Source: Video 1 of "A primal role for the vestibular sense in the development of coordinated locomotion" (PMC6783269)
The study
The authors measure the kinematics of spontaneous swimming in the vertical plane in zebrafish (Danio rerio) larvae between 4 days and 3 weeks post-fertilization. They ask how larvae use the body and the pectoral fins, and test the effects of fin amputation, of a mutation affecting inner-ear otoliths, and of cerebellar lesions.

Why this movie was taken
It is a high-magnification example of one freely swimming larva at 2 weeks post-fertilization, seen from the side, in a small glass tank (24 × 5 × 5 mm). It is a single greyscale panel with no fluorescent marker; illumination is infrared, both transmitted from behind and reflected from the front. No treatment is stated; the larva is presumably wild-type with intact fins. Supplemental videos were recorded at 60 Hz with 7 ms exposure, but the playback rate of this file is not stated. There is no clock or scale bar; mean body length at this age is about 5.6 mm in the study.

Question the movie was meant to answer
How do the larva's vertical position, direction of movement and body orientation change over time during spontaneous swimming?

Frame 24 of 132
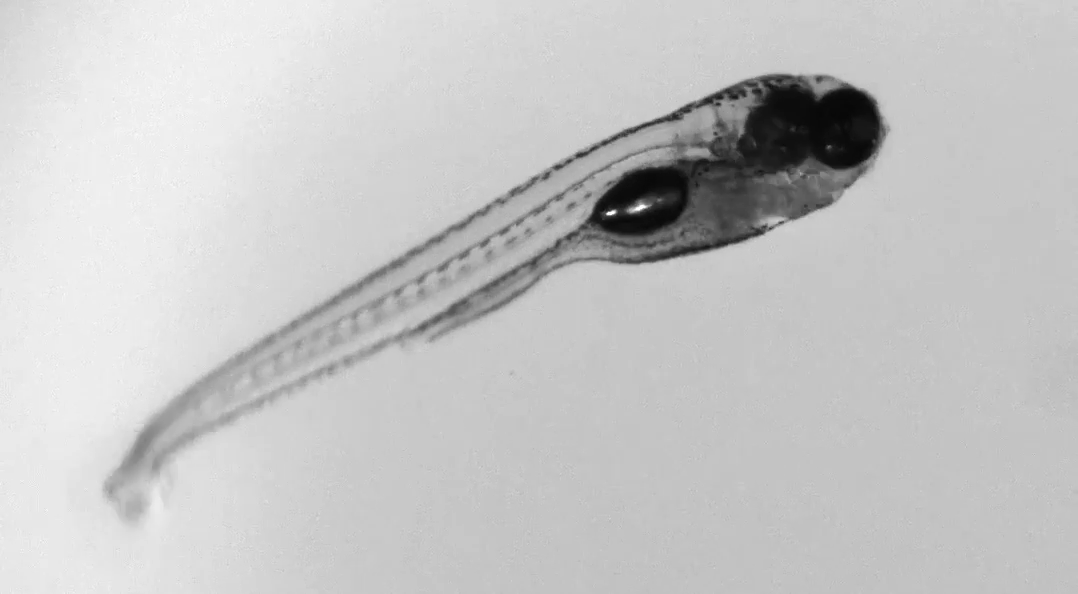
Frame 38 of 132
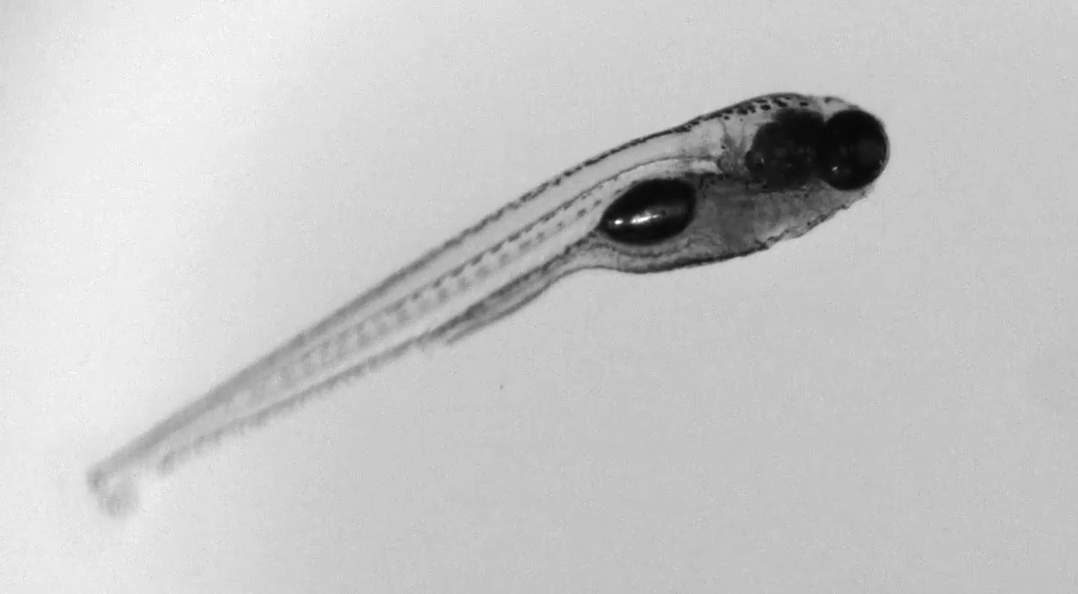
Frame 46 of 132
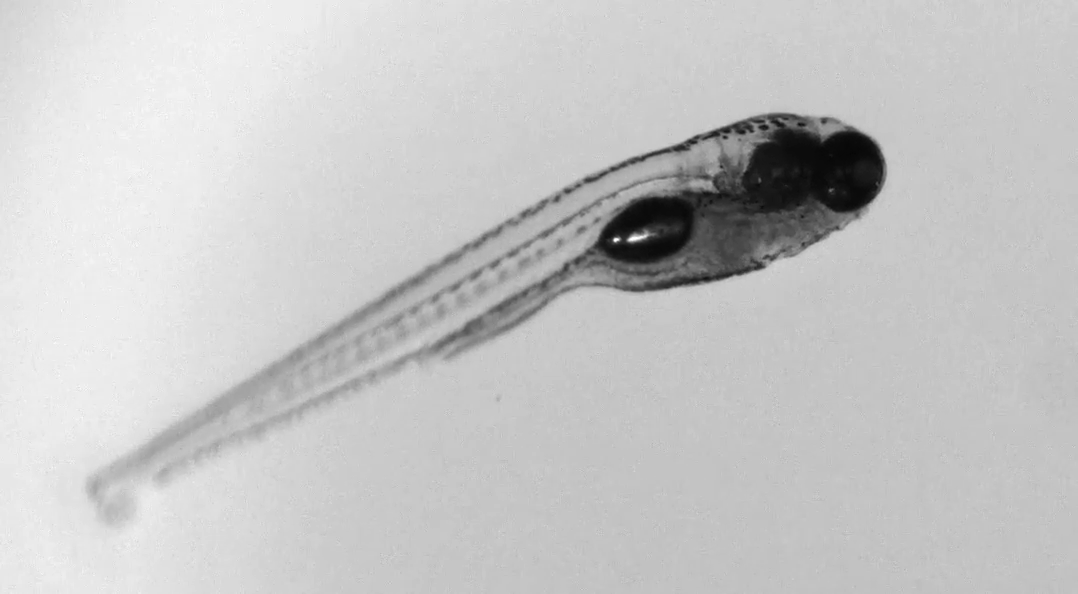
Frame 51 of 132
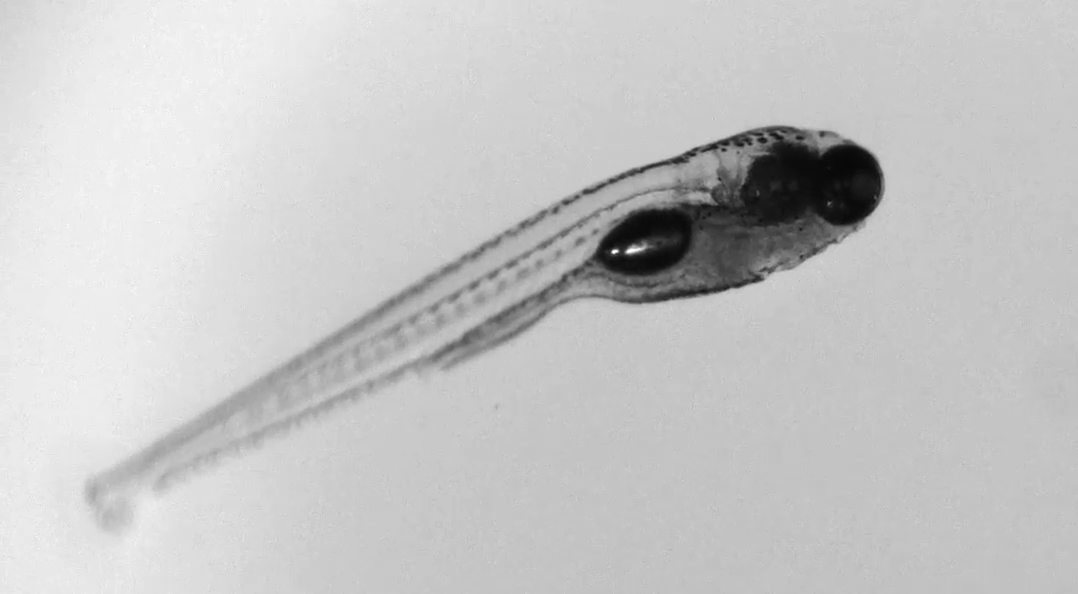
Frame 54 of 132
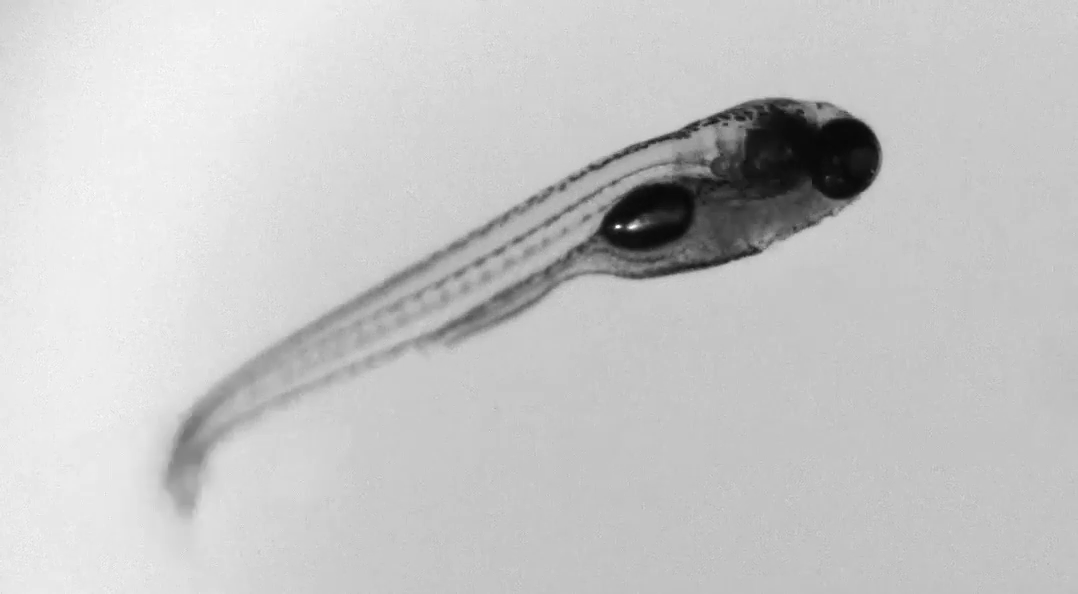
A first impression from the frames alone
A throat expansion follows every bout and relaxes far more slowly than the tail beat. Seen: after each of the four tail beats the lower throat profile bulges and bright curved streaks appear between the gill arches; both fade over roughly 10-20 frames. The swim-bladder glint shows no matching jump, arguing against roll. The slow decay argues against simple inertial sloshing. Inference: a breathing, swallowing or suction stroke is timed to locomotion, possibly using forward motion to draw water over the gills. No prey is visible. Fins folding back over the gill region could add streaks but would not readily deepen the throat outline.

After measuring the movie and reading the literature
Throat opens once with every swim bout
In one young zebrafish, the floor of the throat dropped once with each of four short swims and closed smoothly over a few tenths of a second, with no throat stroke seen in between, though whether this is breathing was not tested.

One two-week zebrafish larva, seen from the side, makes four brief climbing bouts. In 4 of 4, the floor of its throat drops and the gill basket opens, then the throat slowly closes. None of the intervals between bouts contains another stroke above about 0.3 pixel. The first reader's observation is therefore real.

After registering every frame on the body, the outline bulges 10-14 pixels against 0.16 pixel noise, roughly 65-90 micrometres if the fish is of mean length. Registering on the head alone gives 10-16 pixels below the jaw and under half a pixel above the head, so rotation is not the main cause. Some evidence is less tidy: the front eye edge correlates with throat depth (0.54), the belly outline also shifts slightly, and after the first bout head depth does not fully return. The gill streaks last only about five frames, less than claimed.

The throat is first pressed inward as the body starts to move, expands during the forward surge and peaks two to three frames after the fastest step. It closes along a single exponential with a time constant of 5.4-6.4 frames, about 0.1 s at 60 Hz.

Cause and function are untested: no muscle recording, flow tracer, mouth gape or oxygen comparison exists here. The first reader thought slow decay argues against a passive cause, but passive recoil also decays exponentially, and the link between stroke size and speed is uninformative with four bouts. Water pressure at about 8 mm/s, near 0.03 Pa, seems too small to move the throat, so I favour an active, probably ventilatory, stroke. A mechanical pull from trunk or shoulder-girdle muscles remains the main rival. Use of forward motion to drive water over the gills is not shown. In Video 2 the head widens after 5 of 5 bouts, but fins overlap that outline and the throat is hidden.

The paper neither mentions nor plots this (figures). The nearest source opened, a review, reports that early larvae synchronise mouth strokes with pectoral-fin beats, and that in hypoxic zebrafish this is obvious at 4 days and absent by 21. What remains new is one stroke per spontaneous bout at two weeks, without stated hypoxia, in one larva over about two seconds. Two rhythms of similar rate could stay aligned that long. Minutes of high-speed filming of mouth and gill cover, with dye and varied oxygen, would decide.

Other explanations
1. Mechanical linkage: trunk or pectoral-girdle muscles pull the hyoid during the bout, without a breathing command. For: strict lock to thrust; fins beat in every Video 2 bout. Against: peak comes 2-3 frames after the fastest step. Not excluded; about 22%.
2. Passive ram inflation or inertia with slow recoil. For: expands during the forward surge; exponential return; r=0.59 (n=4). Against: pressure estimate (inference); peak lags speed. About 8%.
3. Head roll or yaw. For: eye edge correlates 0.54 with throat depth and head rotates 1-3 degrees relative to trunk. Against: that rotation is a step that persists while the throat relaxes; head-only registration keeps the bulge with under 0.5 px dorsal change at s=40; eye-edge shifts have no consistent sign (-5, +1, +4, 0 px). About 3% as the sole cause; may add to bout 1.
4. Fin fold-back. Could add streaks; would not deepen the outline under the jaw or decay over 20 frames. About 2%.
5. Suction or swallowing of prey. No prey visible; similar stroke in 4 of 4 bouts. Would be an active stroke, so it is part of the 65%.

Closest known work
Nearest opened: PMC9923008, a review: in early fish larvae buccal/opercular movements are synchronised with rapid pectoral fin movements; in zebrafish under hypoxia (Zimmer et al. 2020, original not opened) this is obvious at 4 dpf and absent by 21 dpf. Same: mouth strokes timed to fin use. What is left as new: one stroke per whole spontaneous climbing bout at 14 dpf, with no stated hypoxia, in one larva.
PMC4097112 (opened): fins' respiratory versus locomotor roles; passages returned describe no bout-locked throat stroke.
PMC3281131 (opened): suction combined with forward swimming in prey capture at 7 and 14 dpf; here no prey is visible.
PMC3675323 (opened): jaw protrusion coordinated with trunk movement in juvenile strikes; feeding only.
PMC8265374 (abstract only): jaw gape frequency assay.
Searches found no report of one buccal stroke per spontaneous bout; paywalled work was not reachable.

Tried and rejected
- First landmark attempt merged eyes and bladder into one blob; replaced by template registration, later checked with head-only registration.
- Gill-streak contrast (p90-p50) is confounded by blur and outline shift; not used.
- Video 2 bright-patch intensity is confounded by fin overlap; not used.
- Roll/yaw as sole cause rejected, although the eye-edge correlation of 0.54 speaks for a small contribution. Glint and bladder-height measures are noisy.
- Amplitude against speed (r=0.59, n=4) is too few to decide active versus passive.
- My earlier draft put the peak 1-2 frames after the fastest step and said the dorsal outline never changed; rechecking gives 2-3 frames, and the whole-body registration shows dorsal drifts of up to about 2 px at s=20 around bout 2.
- Frames 2 and 3 are near-duplicates; no effect on the result.

